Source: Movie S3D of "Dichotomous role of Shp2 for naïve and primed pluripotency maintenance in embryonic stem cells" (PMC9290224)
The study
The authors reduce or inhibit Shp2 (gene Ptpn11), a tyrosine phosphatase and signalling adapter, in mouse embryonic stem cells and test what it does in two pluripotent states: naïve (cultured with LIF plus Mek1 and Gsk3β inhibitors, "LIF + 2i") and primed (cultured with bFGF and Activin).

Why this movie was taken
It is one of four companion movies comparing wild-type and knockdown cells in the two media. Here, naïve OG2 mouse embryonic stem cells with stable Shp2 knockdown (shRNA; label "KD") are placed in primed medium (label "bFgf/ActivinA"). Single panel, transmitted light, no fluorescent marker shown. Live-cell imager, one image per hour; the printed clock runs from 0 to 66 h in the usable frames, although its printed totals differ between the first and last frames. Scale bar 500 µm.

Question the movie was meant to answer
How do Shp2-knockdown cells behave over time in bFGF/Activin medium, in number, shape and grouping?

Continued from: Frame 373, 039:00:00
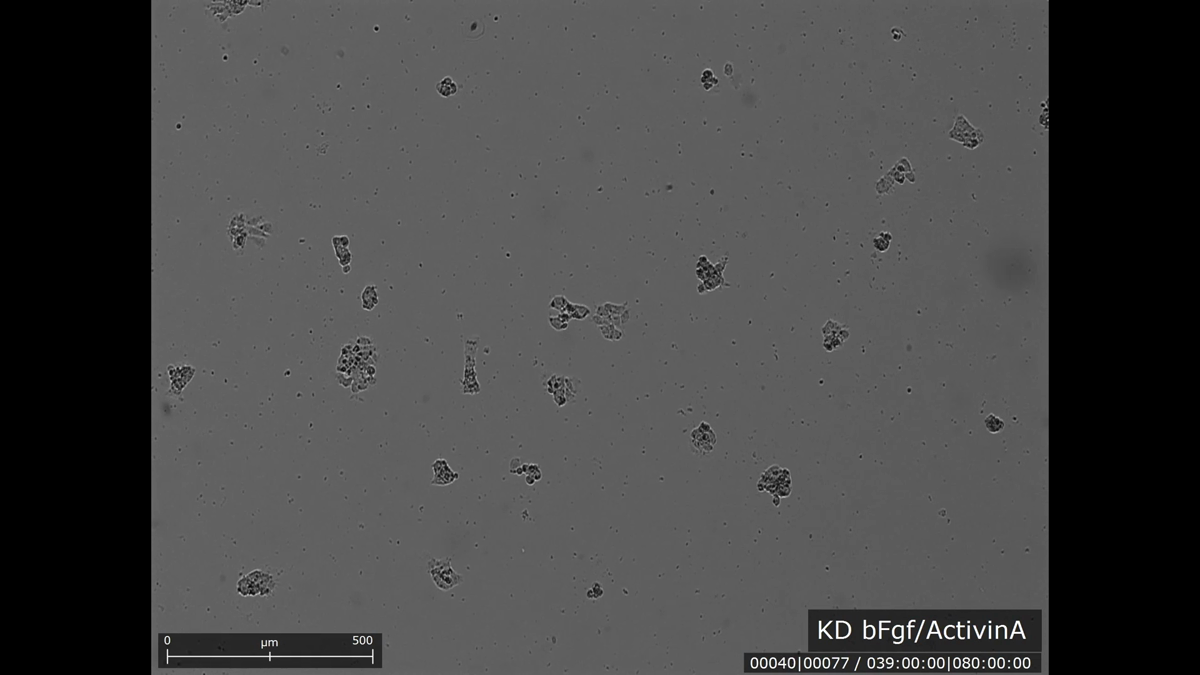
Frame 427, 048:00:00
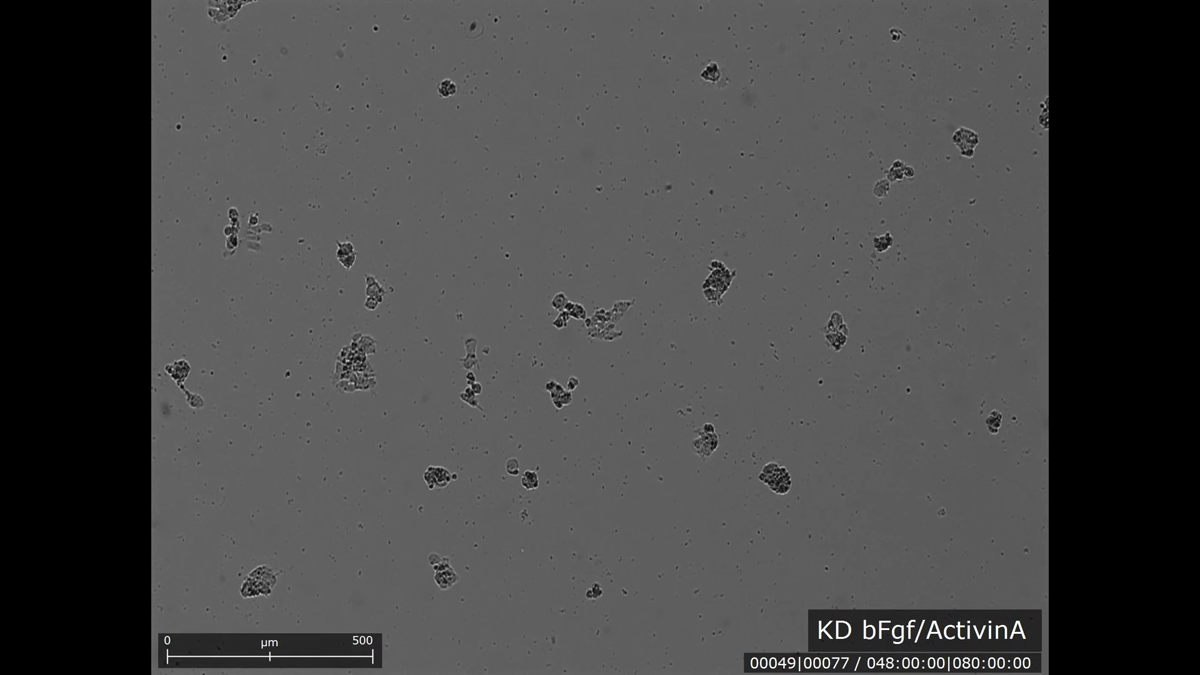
The knockdown colonies are sorting into two behaviours: some compact, while others pull apart along weak contacts. The lower-right colony took its projection back and was a smooth oval by about 45 h, so the projection was not lasting outgrowth. The colony right of centre withdrew its pointed protrusions, and the triangular one at upper right rounded up by 48 h. Cortical tension probably outweighed substrate grip in these colonies.

The stalked column thinned from about 40 h and now has a flat upper part barely joined to a compact lower group. The fan-shaped colony at upper left separated into a chain of rounded cells and a few thin, flat ones. Two of its flat cells became spheres at 42 h; one position held spread cells again by 43 h, while the other sphere never respread and was blebbed by 48 h, which suggests early death. At far left, flat cells moved out from about 42 h and are now tethered only by a thin stalk, so they still migrate and adhere. Fusion also continues: a small neighbour joined the upper cluster by about 43 h.

Compact clusters still outnumber flat epithelial sheets. Weak FGF–Erk signalling could explain this, but shape alone cannot establish pluripotent state. Covered area rises by about a tenth, so expansion is slow.

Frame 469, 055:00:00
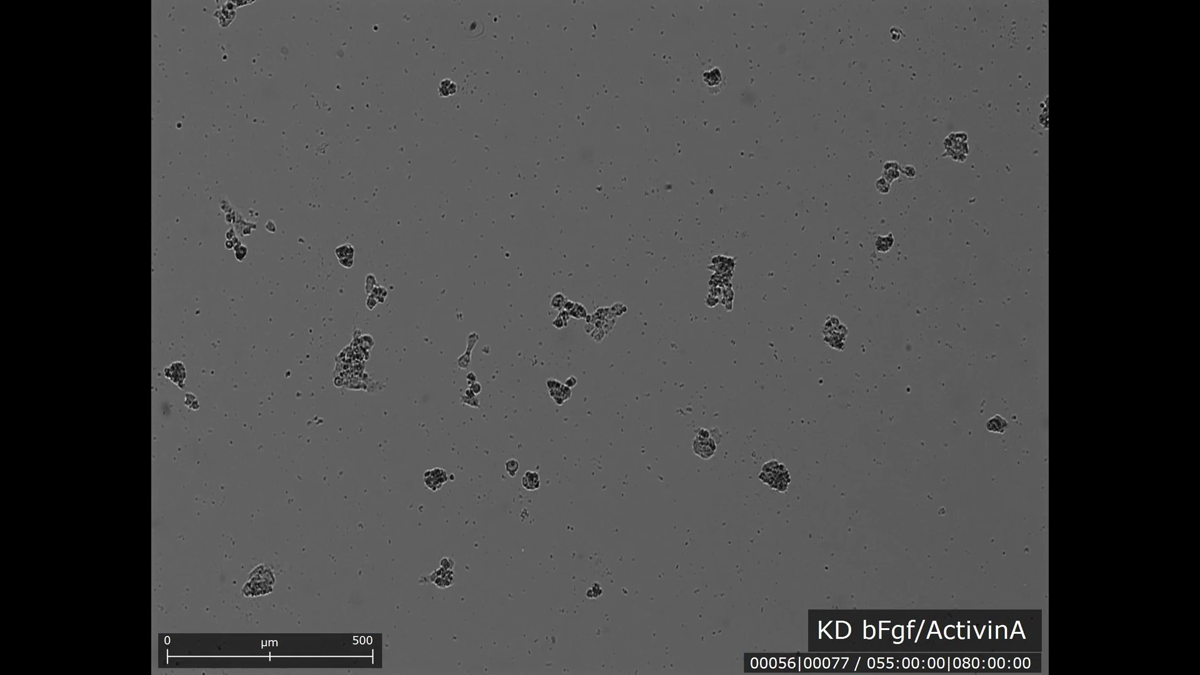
The knockdown cells are still remodelling their contacts, weak links now break outright, and at least one cell probably dies. The sphere beside the fan-shaped colony at upper left broke at 49 h into two or three tiny bodies that stayed in place and never spread, which fits apoptotic fragmentation. At far left, the stalk holding the migrating cells to their colony was lost by 49 h. The freed group then drew in and by 55 h is a small lobed cluster. The upper part of the stalked column also separated from the lower group and stretched into a spindle with swollen ends, so it still grips the substrate.

Separation is not always final: the fan-shaped colony regained contact with its flat cells by about 50 h, before a small cell ended up apart at its outer side by 55 h. The large colony above and right of centre lengthened from an oval into a knobbly column, probably by cell rearrangement with possible division. The large left colony put out a flat edge, while the central patch's arm rounded up early.

Adhesion and contractility remain active, yet colonies are still small and isolated, and covered area rises by only about 7% in 7 h.

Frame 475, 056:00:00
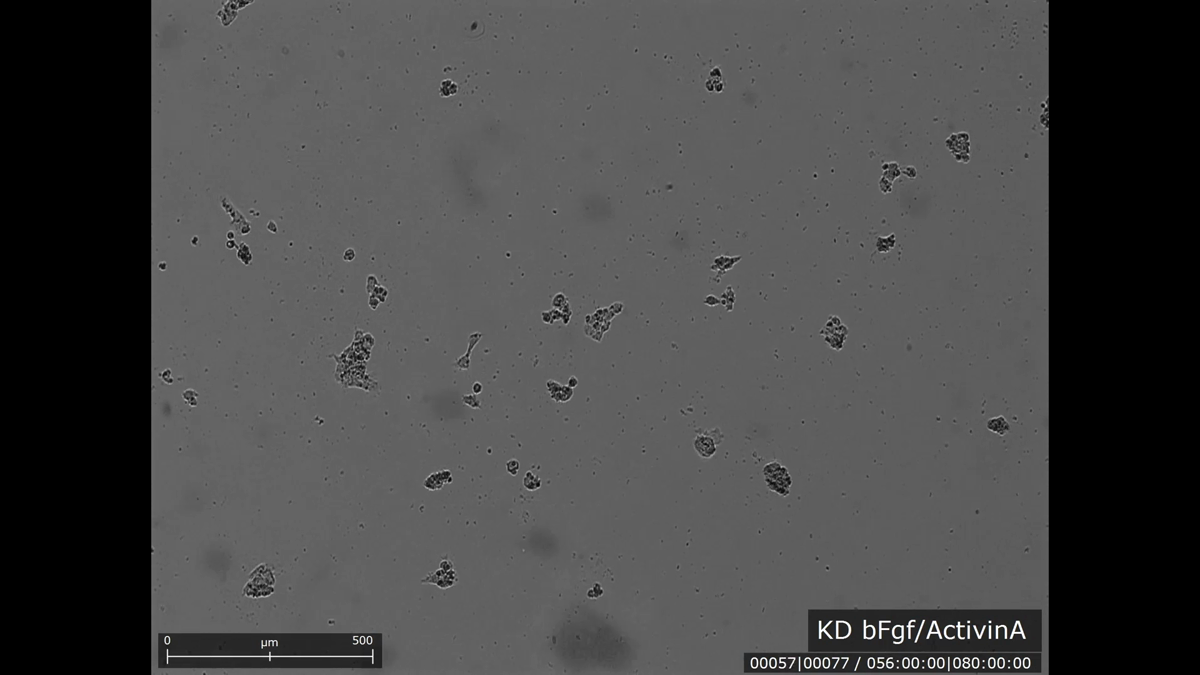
The knockdown colonies suddenly shed cells, exposing how weakly many were anchored; about a tenth of the covered area goes within the hour. The knobbly column above and right of centre loses its middle, leaving a pointed patch and a small lower cluster. The central pair loses its bridge of rounded cells, the compact colony at left shrinks to one small body, and the far-left colony to a fragment. The tiny thread-bearing body at upper right, which had hardly changed since it landed at 32 h, also disappears.

Losses at so many separate sites, together with replaced loose particles, new out-of-focus shadows and a slight common shift, suggest fluid shear from a medium change or handling, as at 31 h. The companion fields shift at the same clock hour, and knockdown cells in naïve medium lose a whole dome then, so the cause lies outside this well. Synchronous death is less likely, although dying cells would come away most easily. Rounded cells probably had few integrin contacts and were held mainly by their neighbours; flat cells such as the spindle and the right-hand central patch remain. Reduced Shp2 could weaken adhesion, but this movie alone cannot show that. Two small bodies newly present at left may be resettled cells, so they are not evidence of division.

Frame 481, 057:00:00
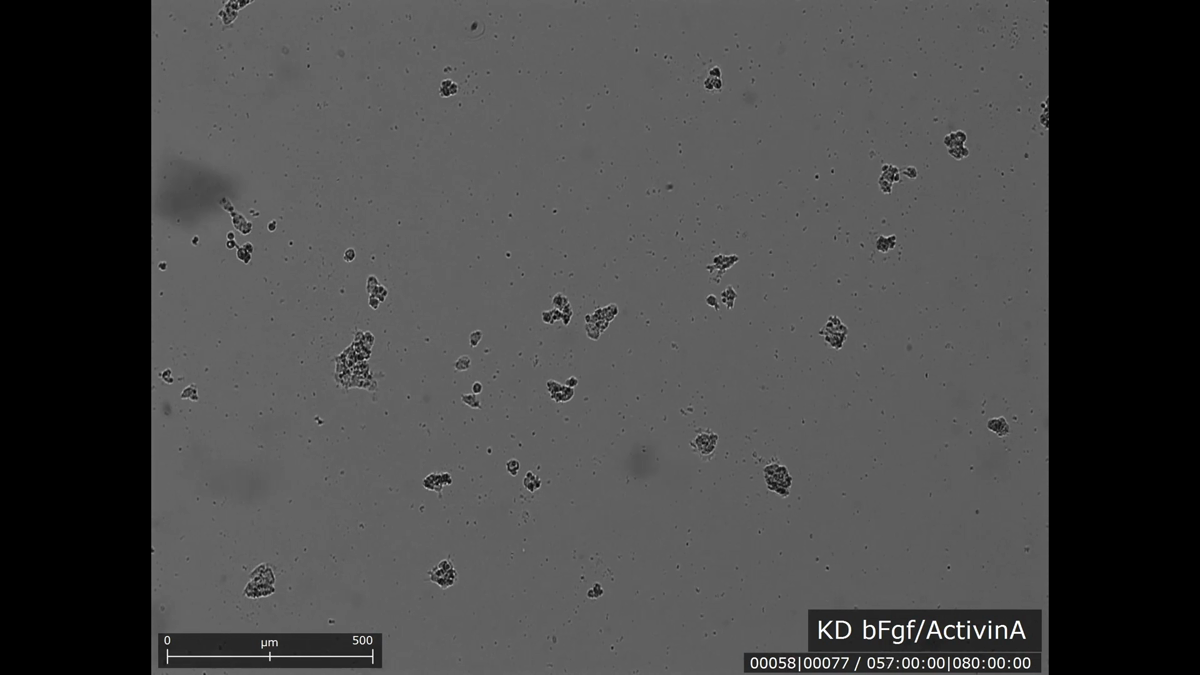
The knockdown cells answer the disturbance mainly by contracting, and no further clusters are lost, which supports a single mechanical event at 56 h rather than spreading death. The spindle left of centre, dumbbell-shaped an hour ago, is now two separate compact bodies where its ends lay. It was therefore probably two cells joined by a thin bridge. The bridge broke and each end recoiled; late separation of daughters is possible, but no mitotic rounding was seen beforehand.

Elsewhere, the colony near the bottom shortens its pointed protrusion, the flat cell beside the fan-shaped colony rounds, and a small cell parts from the cluster right of centre. Actomyosin tension probably outpulls integrin grip and weak cell contacts here. One group behaves differently: the cells that had earlier crept out of the far-left colony, which outlasted most of it, draw out into a triangle, so they are alive and still gripping the dish. The colony's own remnant beside them stays a small curved body. The extra objects come from separation, not demonstrable growth.

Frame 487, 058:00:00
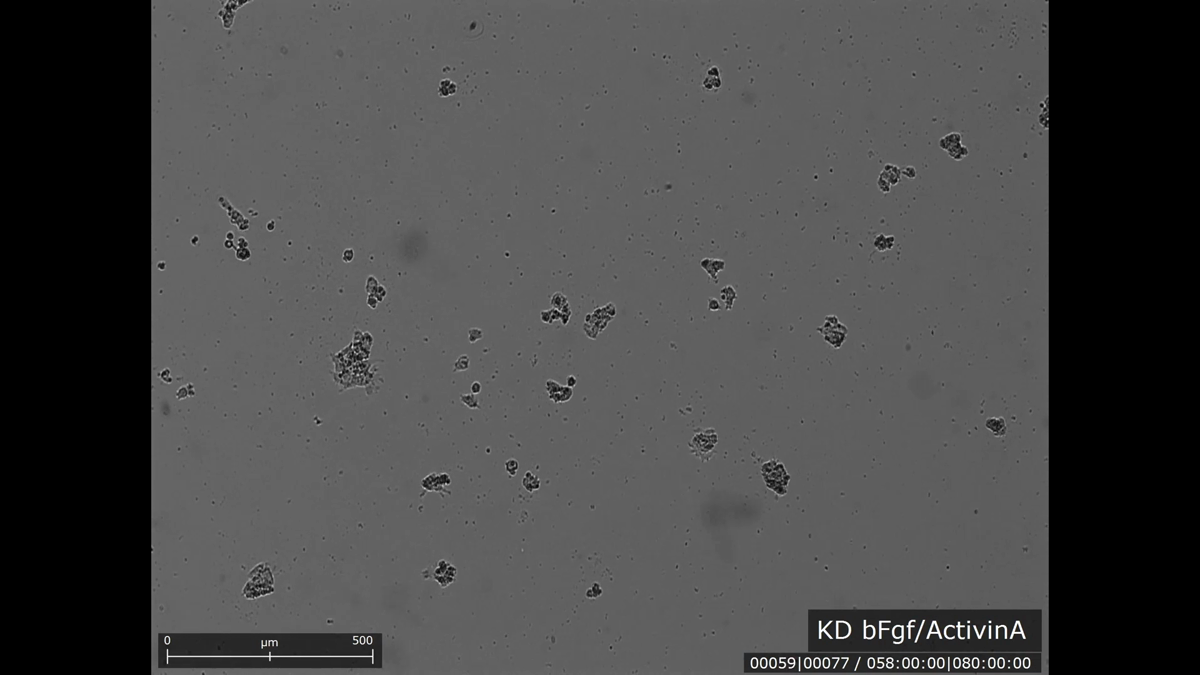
The knockdown cells are beginning to regrip the substrate in places, while others still contract. The large left colony gives the clearest response: its smooth lower skirt becomes a fringe of thin projections, longest on the side facing the centre. These are probably actin-driven protrusions with new integrin contacts, although retraction fibres left by a withdrawing edge could look similar. The cluster below and left of centre also puts out two short, leg-like extensions, and the upper half of the broken spindle flattens slightly without rejoining its partner.

Contraction continues elsewhere. The pointed patch above and right of centre pulls in its ragged arms to become a compact triangle, and the upper-right colony tightens. The freed group at far left, triangular an hour ago, is lobed again with small round bodies at one side, so its spreading was brief; blebbing, division or rearrangement could explain this. The colony remnant beside it does not respond.

No cluster is lost, and the colonies show no clear growth.

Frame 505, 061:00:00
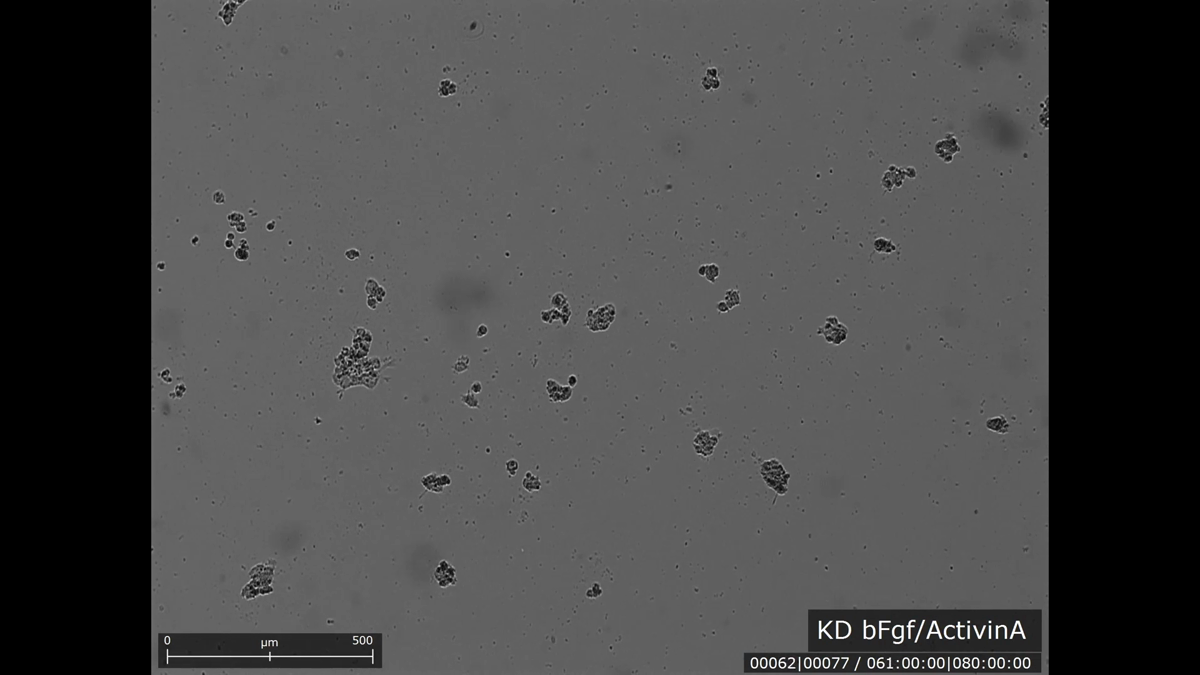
The knockdown colonies are mostly losing substrate grip and rounding, so the recovery after the disturbance is patchy. The upper half of the broken spindle still grips with a ragged edge by 61 h, but the pointed patch above and right of centre withdrew its arms into a compact body with a round cell attached. The colony below and right of centre lost most of its fine fringe. Cortical actomyosin tension probably again exceeds integrin anchorage. One of the two leg-like extensions of the lower-left-of-centre cluster was gone by 59 h, leaving a single thin strand, so they may have been retraction fibres.

Two colonies still reach outward. The base of the large left colony has flattened into a smoother sheet with persistent projections toward the centre, favouring active spreading there. The lower-right colony put out one thin thread that lengthened steadily from 59 to 61 h while the colony edge stayed still, as a growing protrusion would.

Contacts change both ways. The chain at upper left thinned, then split off a rounded end cell by 61 h, while the small cell that parted from the cluster right of centre touches it again. No cluster was lost, and net growth is not evident.

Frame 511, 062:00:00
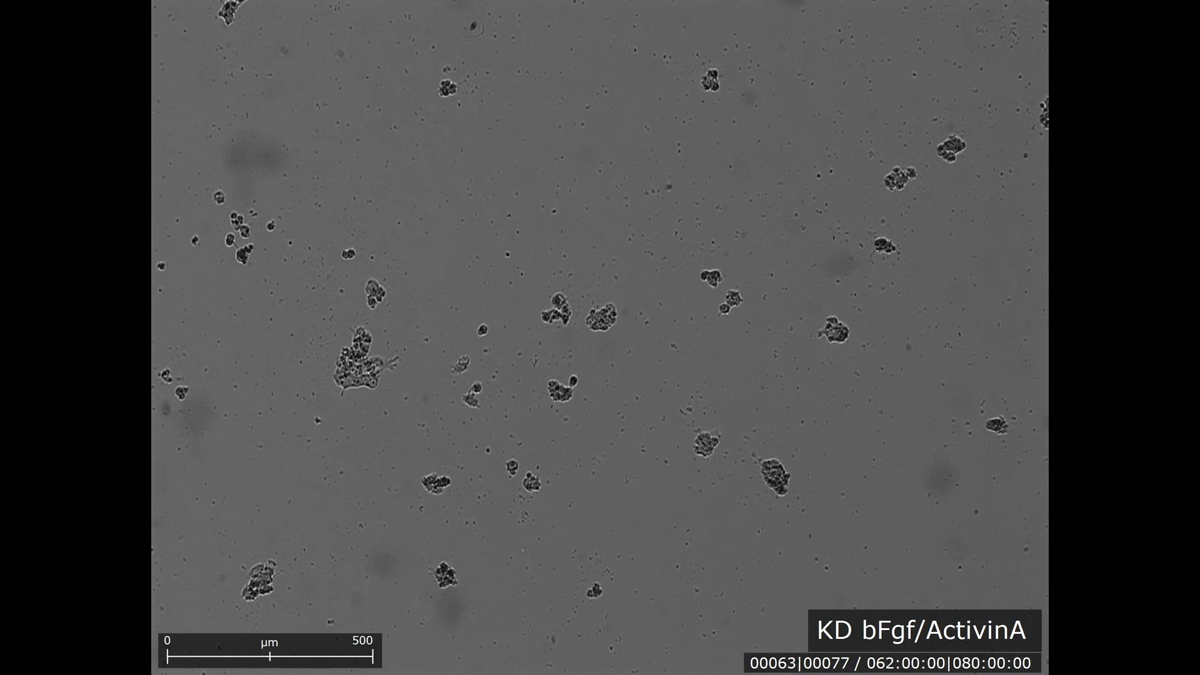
The knockdown cells are still withdrawing thin processes, while the large left colony keeps its grip. The lower-right colony has taken back the thread that had lengthened below it over the previous hours, so that thread was probably an exploratory, actin-based protrusion that failed to anchor. The cluster below and left of centre has lost its last strand, which could be a retraction fibre giving way. In the large left colony, the fine fringe facing the centre has gathered into one thicker, branched projection and the base remains a flat sheet, so integrin adhesion and actin remodelling probably continue there.

Small groups are becoming more lobed. The small body above that colony is now two touching round cells, either a division or two existing cells rounding apart. The group above and right of centre changes from two lobes to three, with the same ambiguity. In the upper-left chain, the lower cluster becomes knobbly, with a thin thread to a neighbouring cell; rearrangement or early apoptotic blebbing could explain this. No cluster is lost, and colony area does not clearly grow.

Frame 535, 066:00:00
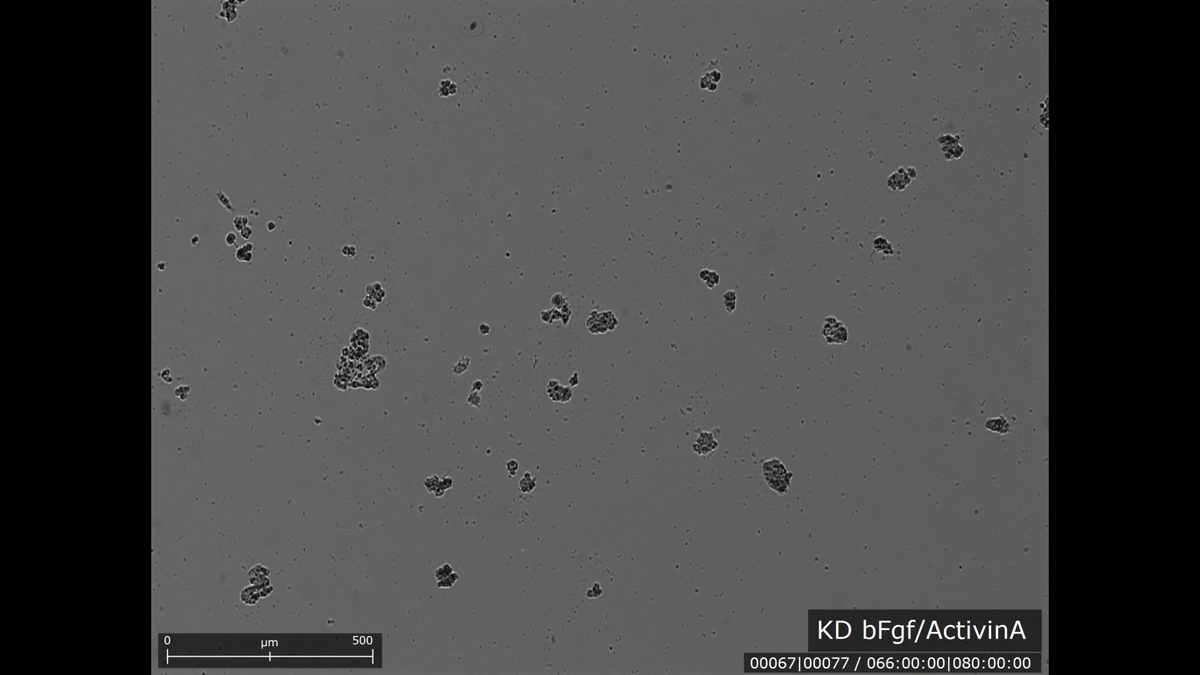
The knockdown colonies finish this stretch by rounding further, and even the large left colony, which I expected to keep its grip, now contracts. Its branched projection is gone by 63 h, and its flat base breaks up into rounded cells by 65–66 h, so the spreading there was temporary. The colony right of centre also loses its side projection by 63 h. The lower-right colony still probes: a fine thread reappears below it at 63–64 h and is withdrawn by 65 h. Actomyosin tension probably outweighs integrin anchorage, although declining health could look the same.

Cohesion persists: the small cell beside the cluster right of centre broadens its contact, merges by about 66 h and tightens into one narrow body, probably through E-cadherin. A round cell at the top of the upper-left chain does the opposite, stretching into a spindle by 65–66 h, so some cells remain viable and able to spread.

No cluster is lost. The cells survive as small, scattered, mostly compact groups rather than expanding flat sheets, and the area lost at 56 h has not been regained. In the companion movie, wild-type cells in this medium have by now spread, scattered and covered much of the field, so the weak outgrowth goes with the knockdown. Weak FGF–Erk signalling could contribute, but shape alone does not show it.

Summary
Primed medium gives these Shp2-knockdown cells bFGF and Activin cues, while integrins, E-cadherin and actomyosin set how they grip the dish and each other. Over the first clock (0–17 h), sparse cells spread, rounded, joined neighbours and showed candidate divisions. After a restart of unknown gap, one probable division respread (9–15 h), and groups fused into cohesive colonies by about 30 h. Covered area grew slowly throughout, by about 15–20% per interval to 21 h and 7–12% later, roughly doubling between 0 and 55 h on the second clock. From 39 to 55 h, colonies kept remodelling, weak links broke, and one cell probably fragmented by apoptosis (49 h). A few compact clusters kept the same shape for a day or more and were probably dead or arrested. Cells detached at 31 h and especially 56 h, when about a tenth of the area went. The companion fields shifted at the same hours, so handling or a medium change is the likely cause. Afterwards cells mostly contracted, with brief respreading, and by 66 h remained as scattered, compact, lobed groups. Residual Shp2 or independent signalling could sustain survival.

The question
For number, the cells survive and expand only weakly: covered area about doubles by 55 h, drops at 56 h and has not recovered by 66 h. Area misses piling up, so it is not a cell count. Over the same 0–55 h, area rises roughly eightfold for wild-type cells in this medium and about 4.6-fold for knockdown cells in LIF + 2i. For shape, knockdown cells alternate between spread and rounded states, then become mostly compact (57 and 66 h). For grouping, they form small, cohesive, isolated colonies, some fusing (9 and 30 h) and others splitting (48–61 h). Wild-type colonies instead spread, and many elongated cells scatter from them; knockdown cells in LIF + 2i form large, smooth domes. The poor outgrowth therefore appears when knockdown and primed medium are combined, in one field per condition. In earlier work, Shp2-null mouse embryonic stem cells proliferated less with similar survival and had blunted bFGF–Erk signalling (PMC2655646), which fits. The movie cannot show Erk activity or pluripotent state.

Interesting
1. Many cells were lost together at 56 h, while several flat cells stayed. Weak integrin anchorage could make rounded cells vulnerable to fluid shear. I am confident the loss was mechanical, because companion fields moved at the same hour and knockdown cells in LIF + 2i lost a dome too, but not that Shp2 caused the weakness. Calibrated flow on wild-type, knockdown and Shp2-rescued cells, with paxillin staining, would test it.

2. Flat states rarely lasted late on: the large left colony spread by 61 h, then rounded by 65–66 h, and a thread from the lower-right colony was extended and withdrawn twice. Contractility may outweigh adhesion, or health may be declining. Confidence in the contraction is high, in its cause low. A ROCK inhibitor with a caspase reporter and traction-force imaging would separate these.

3. Area only doubled in 55 h, although mouse embryonic stem cells leaving the naïve state can cycle in about 10.5 h (PMC6541595). Longer cycles, death balancing division, motionless arrested clusters or tighter packing could explain the shortfall. Confidence in slow growth is high, in its cause low. Nuclear-reporter tracking with FUCCI and a death dye, plus Erk activity reporting, would distinguish them.

